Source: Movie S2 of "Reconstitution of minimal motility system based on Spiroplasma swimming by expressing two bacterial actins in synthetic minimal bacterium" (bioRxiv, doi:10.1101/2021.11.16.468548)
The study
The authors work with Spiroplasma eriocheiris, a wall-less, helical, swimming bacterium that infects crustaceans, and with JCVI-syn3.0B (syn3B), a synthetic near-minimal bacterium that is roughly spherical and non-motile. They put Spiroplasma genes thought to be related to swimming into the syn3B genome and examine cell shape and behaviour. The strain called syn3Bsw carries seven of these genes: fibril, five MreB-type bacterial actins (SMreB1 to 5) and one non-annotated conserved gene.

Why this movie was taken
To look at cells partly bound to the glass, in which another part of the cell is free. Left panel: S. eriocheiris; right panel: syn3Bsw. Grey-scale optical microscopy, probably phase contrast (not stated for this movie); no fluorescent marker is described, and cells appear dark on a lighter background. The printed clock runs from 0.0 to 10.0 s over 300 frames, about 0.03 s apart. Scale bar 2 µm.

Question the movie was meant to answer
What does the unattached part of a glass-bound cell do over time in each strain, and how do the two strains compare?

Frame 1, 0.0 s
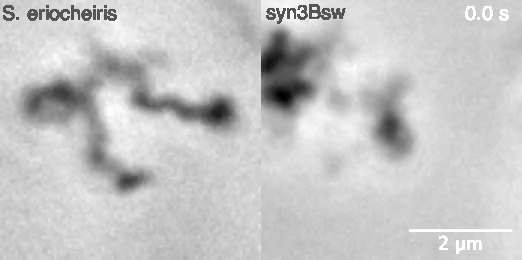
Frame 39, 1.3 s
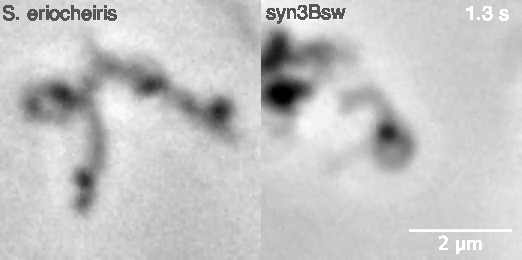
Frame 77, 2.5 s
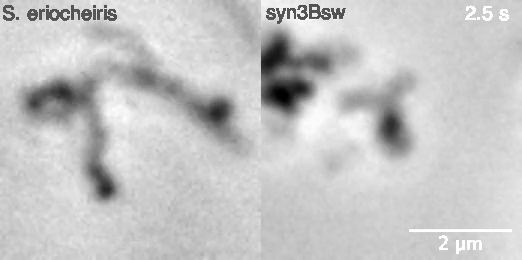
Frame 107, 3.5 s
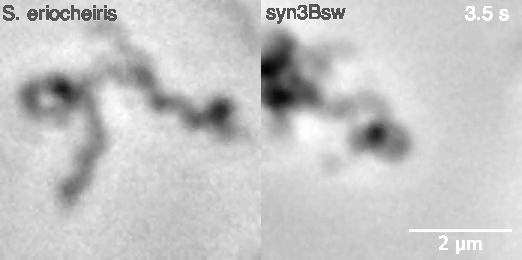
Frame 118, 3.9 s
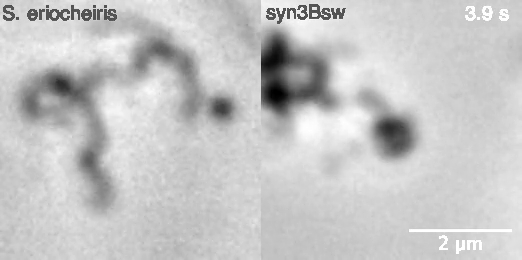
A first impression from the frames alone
The short arm bends at two preferred places: a sharp, dense kink toward the long arm and a softer bend nearer the base away from it. Seen: when the outer half points toward the long arm (0.0, 4.0, 4.2, 5.1, 8.0, 8.5, 8.8, 10.0 s) the arm breaks at a sharp dense node at nearly the same place, roughly 1.6 µm from the junction by eye. When it points away (2.8, 3.4, 3.5, 4.8, 6.2, 6.3, 7.4, 7.5 s) the bend is rounder, lacks the node and sits roughly 0.5 µm nearer the base. Inference: one rigid bend turning about the arm's axis, as the notes propose, should keep the same axial position on both sides. Two sites with different curvature fit better with a helicity boundary hopping between two positions, or with a boundary that shifts along the helix as the arm turns. The difference could also come from tilt of the inner half or from a local glass contact.

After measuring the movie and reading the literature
Arm bend shifts with swing direction; cause unsettled
In one glass-held bacterium the short arm bends farther out when it swings one way than the other; most of that shift can come from viewing a helix with a single flexible spot, but a flexible spot that really moves is not ruled out.

Spiroplasma is a helical bacterium without a wall. Here one cell is held on glass while its short arm swings. The first reader proposed two preferred bend sites, and took them as better evidence for a hopping or shifting helicity boundary than for one rigid bend.

Seen first. In all 14 of 14 swings toward the long arm the strongest bend lies beyond 0.7 µm along my trace; in 13 of 18 swings away it lies nearer. Mean curvature peaks at 0.85 and 0.49 µm, with separate bootstrap intervals. The reader's own frames fit in 7 of 8 cases on each side. The dense node is not exclusive: 32 of 65 toward frames have it, but so do 31 of 57 near-straight and 26 of 90 away frames.

The two sites coexist. Near-straight arms show a left turn at 0.45 µm and a right turn at 0.85 µm, and both occur together in 91% of toward, 81% of straight and 62% of away frames. The spacing is near half the 0.67-0.79 µm pitch in Fig. 1C, so I infer successive turns of the helix. Between swings, the curvature difference has one peak at 0.76 µm.

A simulated helix of matching amplitude with one fixed hinge, traced the same way, splits the apparent bends by 0.29-0.31 µm, against 0.37 observed; a smooth rod with one hinge gives no split. So the reader's step from two apparent sites to two real sites does not hold.

The same simulations also go against a single hinge. They give almost no difference between the centres of right and left bending (0.004-0.012 µm), whereas the arm shows 0.149 µm (95% 0.018-0.243), nearer to simulated hinges 0.16-0.36 µm apart. The right and left slopes differ too. Cross-validation does not separate one hinge from two (0.471 and 0.460), and simulated hopping shows that this test has little power. I therefore put one hinge at about 55% and a hinge that moves at about 35%.

Untested: handedness, glass contacts, out-of-plane tilt, other cells. A helicity boundary is therefore an idea, not a result. The two other movies opened are too coarse.

Fig. 1D appears to show this arm, fixed and wavy at the base with a free part that rotates, but I found no measurement of bend position in the four figures or the passages read. The nearest paper opened, the published version PMC9710875, reports the rotation and not this detail in the passages found. What remains is a direction-dependent bend in one arm.

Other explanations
1. The bending zone itself shifts or hops by roughly 0.15-0.35 µm with direction, as a pinned helicity boundary might (about 35%). For: centroid difference and unequal slopes. Against: one peak in the toward-minus-away curve; the bootstrap lower limit, 0.018 µm, nearly touches the one-hinge value; the shift is near or below the optical resolution. Handedness is untested, so a helicity boundary is only one possible cause.
2. Two direction-specific bends with no standing helix (under 3%): predicts poorly (0.358 vs 0.471), and both turns coexist.
3. Tilt or focus (about 5% alone): contributes to the dark node; in-plane base angle varies by SD 2.3 degrees and does not follow bend direction (Spearman -0.02, p=0.77). Out-of-plane tilt is unmeasured.
4. Local glass contact: base grey SD 4.4 vs background 5.1 and outer arm 43, so the base is still. Contact may place the hinge in either main reading; untested.
5. Tracking or drift (about 2%): ring drift 0 px, traces overlie the arm.

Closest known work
Nearest: PMC9710875 (published version; opened at keywords): same rotating free part of a bound cell; no bend-position analysis in the passages found. PMC5289999 (opened at keywords): S. eriocheiris attached to glass, reversals by kymograph; not bend geometry. PMC8432965 (opened at keywords): review, counter-rotation on either side of a kink. PMC9663586 (opened at keywords): kink propagation in S. citri and engineered Mycoplasma. PMC6244147 (opened at keywords): bending in free swimmers. PMC7099143 (coexisting helices) is not in the open collection, so the search is incomplete there. PMC13310577: title and opening only. Left as new: bend position measured against swing direction in one held arm.

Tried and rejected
Per-frame peaks alone: other turns win in 32 of 90 away frames. Elbow crossing: exaggerated by the helix limb. Cross-validated one vs two hinges: dropped as evidence, no power. First simulations had about three times the real helix curvature, so were replaced by matched ones. My earlier draft wrongly treated frame 248 as a quoted frame, called the side difference compatible with simulation, and put one hinge at 80%; all corrected. Spin of the outer helix about its own axis: unresolved; a rotating outer helix was simulated only at the unmatched amplitude. The long arm and the syn3Bsw arm were not traced.

